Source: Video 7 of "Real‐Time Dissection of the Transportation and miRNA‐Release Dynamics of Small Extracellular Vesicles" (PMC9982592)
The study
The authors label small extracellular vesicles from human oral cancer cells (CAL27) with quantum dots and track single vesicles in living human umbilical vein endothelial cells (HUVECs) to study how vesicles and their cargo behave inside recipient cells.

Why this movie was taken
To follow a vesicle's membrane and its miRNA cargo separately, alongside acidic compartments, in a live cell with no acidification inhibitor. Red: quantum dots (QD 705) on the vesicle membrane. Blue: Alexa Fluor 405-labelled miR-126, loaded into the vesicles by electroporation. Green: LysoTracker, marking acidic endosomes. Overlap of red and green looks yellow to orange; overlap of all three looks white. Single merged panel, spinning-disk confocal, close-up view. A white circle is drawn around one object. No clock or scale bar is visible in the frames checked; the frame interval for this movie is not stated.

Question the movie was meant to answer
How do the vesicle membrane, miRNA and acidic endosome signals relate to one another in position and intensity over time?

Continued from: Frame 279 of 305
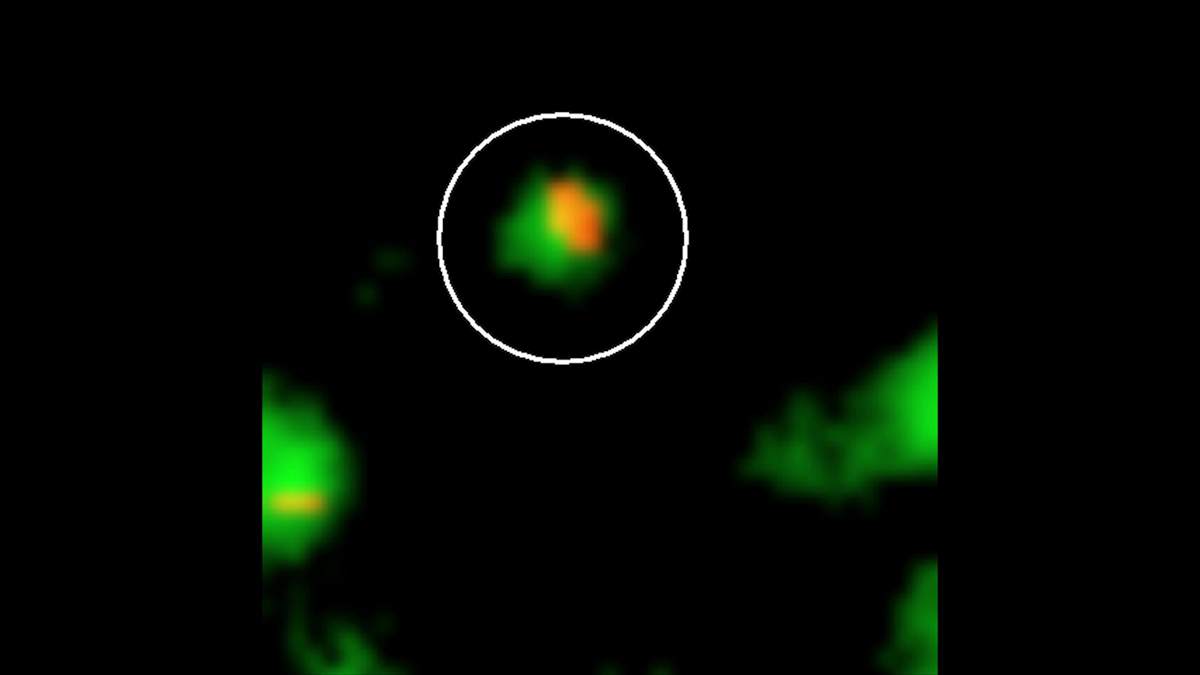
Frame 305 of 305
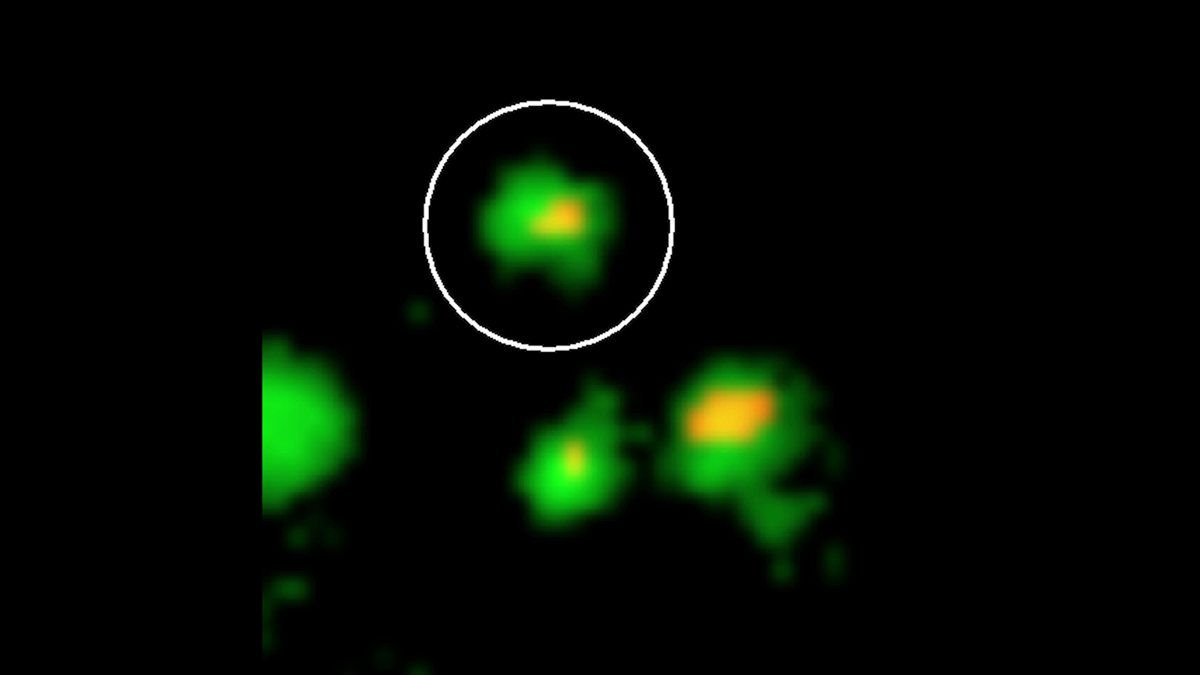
The HUVEC's circled endosome ends the movie acidic and still holding vesicle membrane, but without detectable miR-126. The cargo is missing in every frame here, even as quantum dots repeatedly expand again into a broad core and LysoTracker persists. The absence now totals 40 frames, against at most five in any earlier gap, so neither focus nor the earlier flicker explains it. Digestion would fit: lysosomes contain RNases such as RNASET2 (PMC12439944), labelled fragments could disperse, and quantum dots resist breakdown. Escape without lasting loss of acidity would also fit, since diluted cytosolic miRNA would be invisible. Alexa 405 bleaching remains a third explanation, because miR-126 has weakened in all endosomes since the start.

Two acidic, membrane-rich compartments, probably the small and larger partners, move back into view, so their apparent membrane loss was likely displacement. The small one nears the circled endosome without visible membrane bridging, then withdraws. Its quantum dots shrink, expand and shrink again, as in the circled endosome, so such dips reflect orientation, depth or blinking more readily than membrane breakdown. Neither shows miR-126, giving no sign of cargo transfer.

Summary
The HUVEC holds tumour-cell vesicles in acidic endosomes, which it moves, docks and separates, probably using microtubule motors and tethers. In frame 1, vesicle membrane, miR-126 and LysoTracker overlap in the circled endosome. It docks with a membrane-rich neighbour by frame 16, stays linked with two recognisable cores (frame 58), and separates by frame 83. Other endosomes dock and part repeatedly around frames 89–147, and one docks with the circled endosome around frames 159–163. This resembles "kiss-and-run", in which small pores open and reseal (PMC8186482), but crowding below the resolution limit could look similar.

Several endosomes black out and quickly recover around frames 87, 143 and, repeatedly, 182–202, so focus loss is likelier than rupture. miR-126 in the circled endosome declines in stages: by about two-thirds over the first 40 frames while membrane and acid signals hold, to weak and intermittent from about frame 165, and to nothing after frame 265. It is then absent in all 40 remaining frames, while LysoTracker and some vesicle membrane remain. Nuclease digestion, escape and dilution in the cytosol, or bleaching could do this; none is seen directly. Real times are unknown because the frame interval is not stated.

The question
The movie answers this partly. Membrane and miR-126 start together in an acidic endosome, but their positions and intensities are not locked. Their signals overlap mostly centrally in frames 30–125, apart from a brief excursion around 89–95. From about frame 127 to 231, miR-126 sits mainly to one side, offset by roughly a third of the endosome's width. A fixed channel offset cannot explain this change, because quantum dots and LysoTracker keep a steady relation throughout, and the offset hardly follows the endosome's frame-to-frame motion. Cargo signal is then lost before membrane label, without lasting loss of acidity. This order fits release of vesicle cargo, which in other cells needs endosomal acidification and proceeds without evident endosome damage (PMC7994380). It does not prove release: miR-126 fades in all endosomes from the start, as bleaching would predict, and no cytosolic signal builds up. In the study's companion movie of hydroxychloroquine-treated cells, miR-126 is still visible late, largely over membrane label, although both fade; imaging conditions may differ.

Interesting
First, endosomes dock repeatedly and seem to share membrane label, but show no lasting miR-126 transfer (frames 16–83, 89–147, 159–163). Contact may exchange membrane selectively, or only tether. Confidence in contact is moderate; in exchange, low. Photoconverting one endosome's membrane label, with super-resolution imaging or Rab7 perturbation, would test this.

Second, miR-126 moves from the core to one side of the circled endosome as a longer movement ends (frames 124–128), and stays mainly there for about 100 frames. Cargo may occupy its own lumenal domain, the endosome may have turned, or cargo may have left the vesicle but not the endosome. Confidence is moderate for the shift, low for its cause. Simultaneous multichannel 3D imaging with registration beads, or correlative electron microscopy, would separate these.

Third, endosomes lose visible miR-126 at different times: the small isolated one largely by frame 12 with brief returns, most others by about frame 50, and the circled one after frame 265. Shared bleaching from different starting brightness could produce this order, as could loading, maturation or nuclease activity. Confidence is high for the difference, low for its cause. Bleaching controls, nuclease-resistant miRNA and V-ATPase inhibition would help, with a cytosolic miRNA sensor to detect release.

